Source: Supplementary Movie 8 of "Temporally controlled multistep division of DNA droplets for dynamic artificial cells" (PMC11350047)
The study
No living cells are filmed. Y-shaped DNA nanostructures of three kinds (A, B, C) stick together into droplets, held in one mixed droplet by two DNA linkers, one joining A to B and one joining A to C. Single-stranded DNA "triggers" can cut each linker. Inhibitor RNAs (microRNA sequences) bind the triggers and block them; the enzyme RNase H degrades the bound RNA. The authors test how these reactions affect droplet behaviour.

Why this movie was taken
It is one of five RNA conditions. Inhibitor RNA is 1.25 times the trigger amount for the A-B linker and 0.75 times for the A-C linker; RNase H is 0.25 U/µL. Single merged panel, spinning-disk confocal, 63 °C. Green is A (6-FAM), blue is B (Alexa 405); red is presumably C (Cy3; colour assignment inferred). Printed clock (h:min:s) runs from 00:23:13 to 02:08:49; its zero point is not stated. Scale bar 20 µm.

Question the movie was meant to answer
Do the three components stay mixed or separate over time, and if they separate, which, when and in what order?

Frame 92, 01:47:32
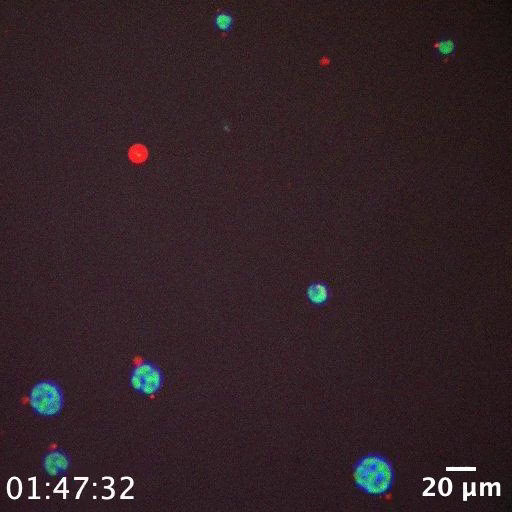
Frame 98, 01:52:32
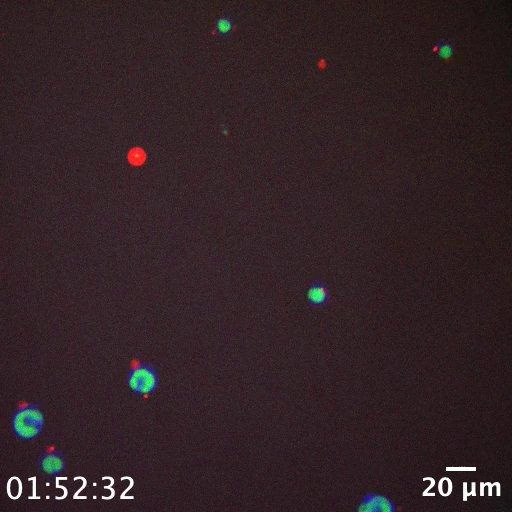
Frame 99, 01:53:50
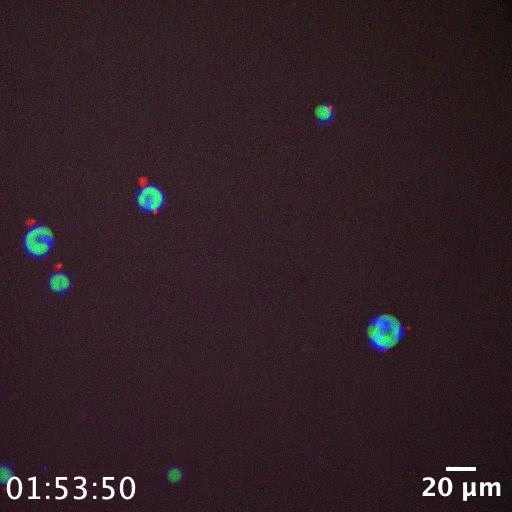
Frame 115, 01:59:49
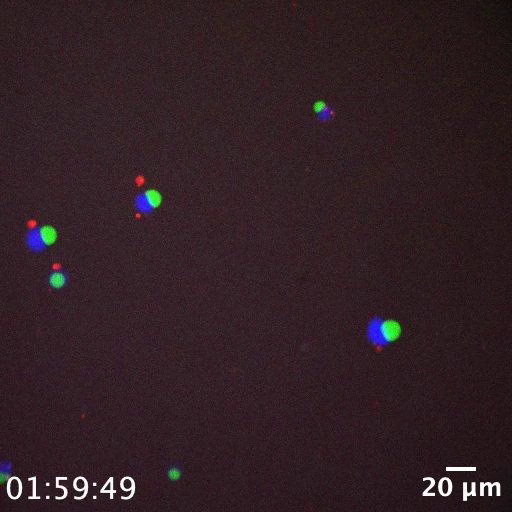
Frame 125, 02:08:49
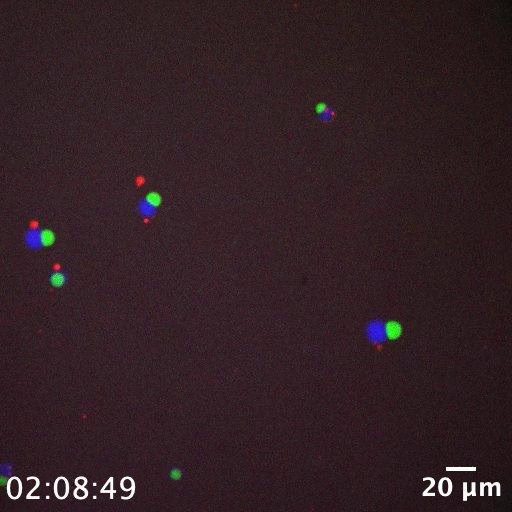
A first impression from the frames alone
B first coats A all round, then retracts into a cap, then nearly detaches: an apparent wetting sequence. Seen: as mottling appears (frame 82 on), bodies of every size gain a B-rich rim, and none shows an A-rich shell. By frames 107-115 the rims have become one-sided B lobes, and by frame 125 the right-hand lobes barely overlap. Established: three-phase shape follows the balance of interfacial tensions, so shell, Janus and separated shapes correspond to a rising A-B tension. Inference: the linker population may be sweeping the system through complete wetting, partial wetting and near non-wetting, so droplet shape could act as an optical readout of remaining A-B linkers. The universal B shell also implies that B has the lower tension against solvent. Channel offset, axial chromatic shift and rotation of lobes into view are alternatives.

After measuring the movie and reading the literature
Blue DNA coats green, then beads beside it
As the last glue between two kinds of DNA is cut, the blue DNA first sits on the outside of the droplet and then gathers into a bead beside the green one, but in other movies of the same paper the green side is outside instead, so being outside is not a fixed property of the blue DNA and its cause is untested.

First, what could not be tested: there are no z-stacks, bead images or known linker fractions, so neither interfacial tension nor linker number was measured.

When the A-B linker is cut, mixed droplets mottle, coarsen and end as a green and a blue body in contact. The B-rich edge the reader saw is present: 29 of 29 body-frames scored from frame 57 to 103 are B-enriched at the edge, against 0 of 5 at frame 28 (about five bodies measured repeatedly). A stable 1 px channel offset exists but cannot make a 2-3 px excess over most directions.

Four details go against the wording. One of six bodies had the rim before mottling. The small top-right body has almost none. The right-hand body carries separate lobes by frames 99-107, so it is not a shell that retracts. A small lower body stays overlapped. Late on, 3 of 3 tracked pairs lose B cover, to 0.26-0.29, and their centres move apart, to 0.69-0.84 of the summed radii; lower left is nearly flat at the end, and none detaches. The printed clock is scrambled, but sizes change smoothly in file order.

S6 repeats the course: B outside, then lobes, then 7 of 7 pairs at 0.93-1.05, almost touching spheres. That fits a falling A-B adhesion, but also coarsening, rotation or loss of material, so a linker-driven sweep through wetting regimes stays at about 35%.

The claim that B generally has the lower tension came out against. In binary movies B was outer in only 3 of 193 (S2) and 12 of 103 (S1) body-frames, and Figs. 2g and 4 print A buds around B. In S7, run with the ternary protocol, the A side was outer in 30 of 33 body-frames at frames 1-7, then mixed as B budded. S9 is mixed, 6 of 10. Binary and ternary runs differ in temperature and microscope.

I therefore keep a narrower finding: in S8 and S6, demixing starts with B at the edge and ends as partially wetted or touching pairs, while which side is outside varies between the paper's movies. The cause is untested. The paper prints the end states, but the passages and searches read do not discuss the order. The nearest outside paper opened, PMC10044877, shows that sticky-end design affects surface tension of Y-motif droplets, not this comparison. Droplet shape as a linker gauge has no support yet.

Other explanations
1. Coarsening at fixed partial wetting, no rise in tension. For: discrete lobes on the right body by 99-107, near-plateau of lower left. Against: right body still opening at the end; S6 continues to near tangency. About 45% as main cause of the late change.
2. Loss of A at the edge, by dissolution near melting or linkers cut from outside in. For: early rim in 1 of 6 bodies at frame 57 and in S6 at frame 21 (2 of 3 bodies above 2 px, third 0.9); bodies shrink; A signal in one body falls 183 to 112 while B stays 174-192 (over frames 28-76 in tracked position). Against: 5 of 6 bodies lack an early rim; bleaching could lower A. About 35% as contributor.
3. Optical offset along z. For: B looks hazier, A and B overlap in projection at 105-109, brightness step near 105, and S2 is A-outer from its first, still mixed frame on another microscope (0 of 29), which an offset could mimic. Against: 0 of 5 B-outer at frame 28 here; S7, on the same kind of set-up, is A-outer (30 of 33); lobes and buds are resolved sideways. About 10% as whole cause.
4. Rotation of existing lobes into view. For: the right body already has lobes; lower left passes through stacked overlap. Against: in lower left A closes from a C to a ball as B leaves one side. About 40% as contributor.
5. Frame order wrong. Clock scrambled, morphology smooth. Under 5%.

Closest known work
PMC11350047, source (opened): same movies; prints the Janus end state and, for binary droplets, A outside; does not discuss outer phase or sequence in the passages read. PMC10044877 (opened in part; nearest outside paper): sticky-end length of Y-motifs strongly affects surface tension at the phase-transition temperature, sequence only slightly affects coalescence period; same kind of motif, but fusion of DNA droplets, with no Janus or wetting passage returned by the search. It makes tension differences between motifs plausible but does not measure A and B here. Not opened, abstracts only: PMC11063173 (DNA coacervate wetting and engulfment), PMC12232295 (interfacial protein changes multiphase coacervate architecture), PMC6189964 (double-emulsion dewetting set by three tensions), PMC9178917 (unequal tensions and Janus shapes in a model). Left as new: only the counted comparison of which side is outside across the paper's movies.

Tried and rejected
Pair boxes in checks were misplaced for several bodies and are replaced by a check and the automatic pairing of; the box 'top' in a check is empty. Lateral channel shift as the cause of the rim: too small. Clock order as true order: rejected on morphology. S9: 6 of 10 body-frames B-outer (3/3, 0/3, 2/2, 1/2), so not a firm repeat. S6 also holds pairs at low distance in earlier frames (0.08-0.47 at frame 45) that later read 0.9 or more, in line with opening or with rotation. S10 and other movies were not opened (limit of five). Contact angles not fitted, because lobes overlap along z.

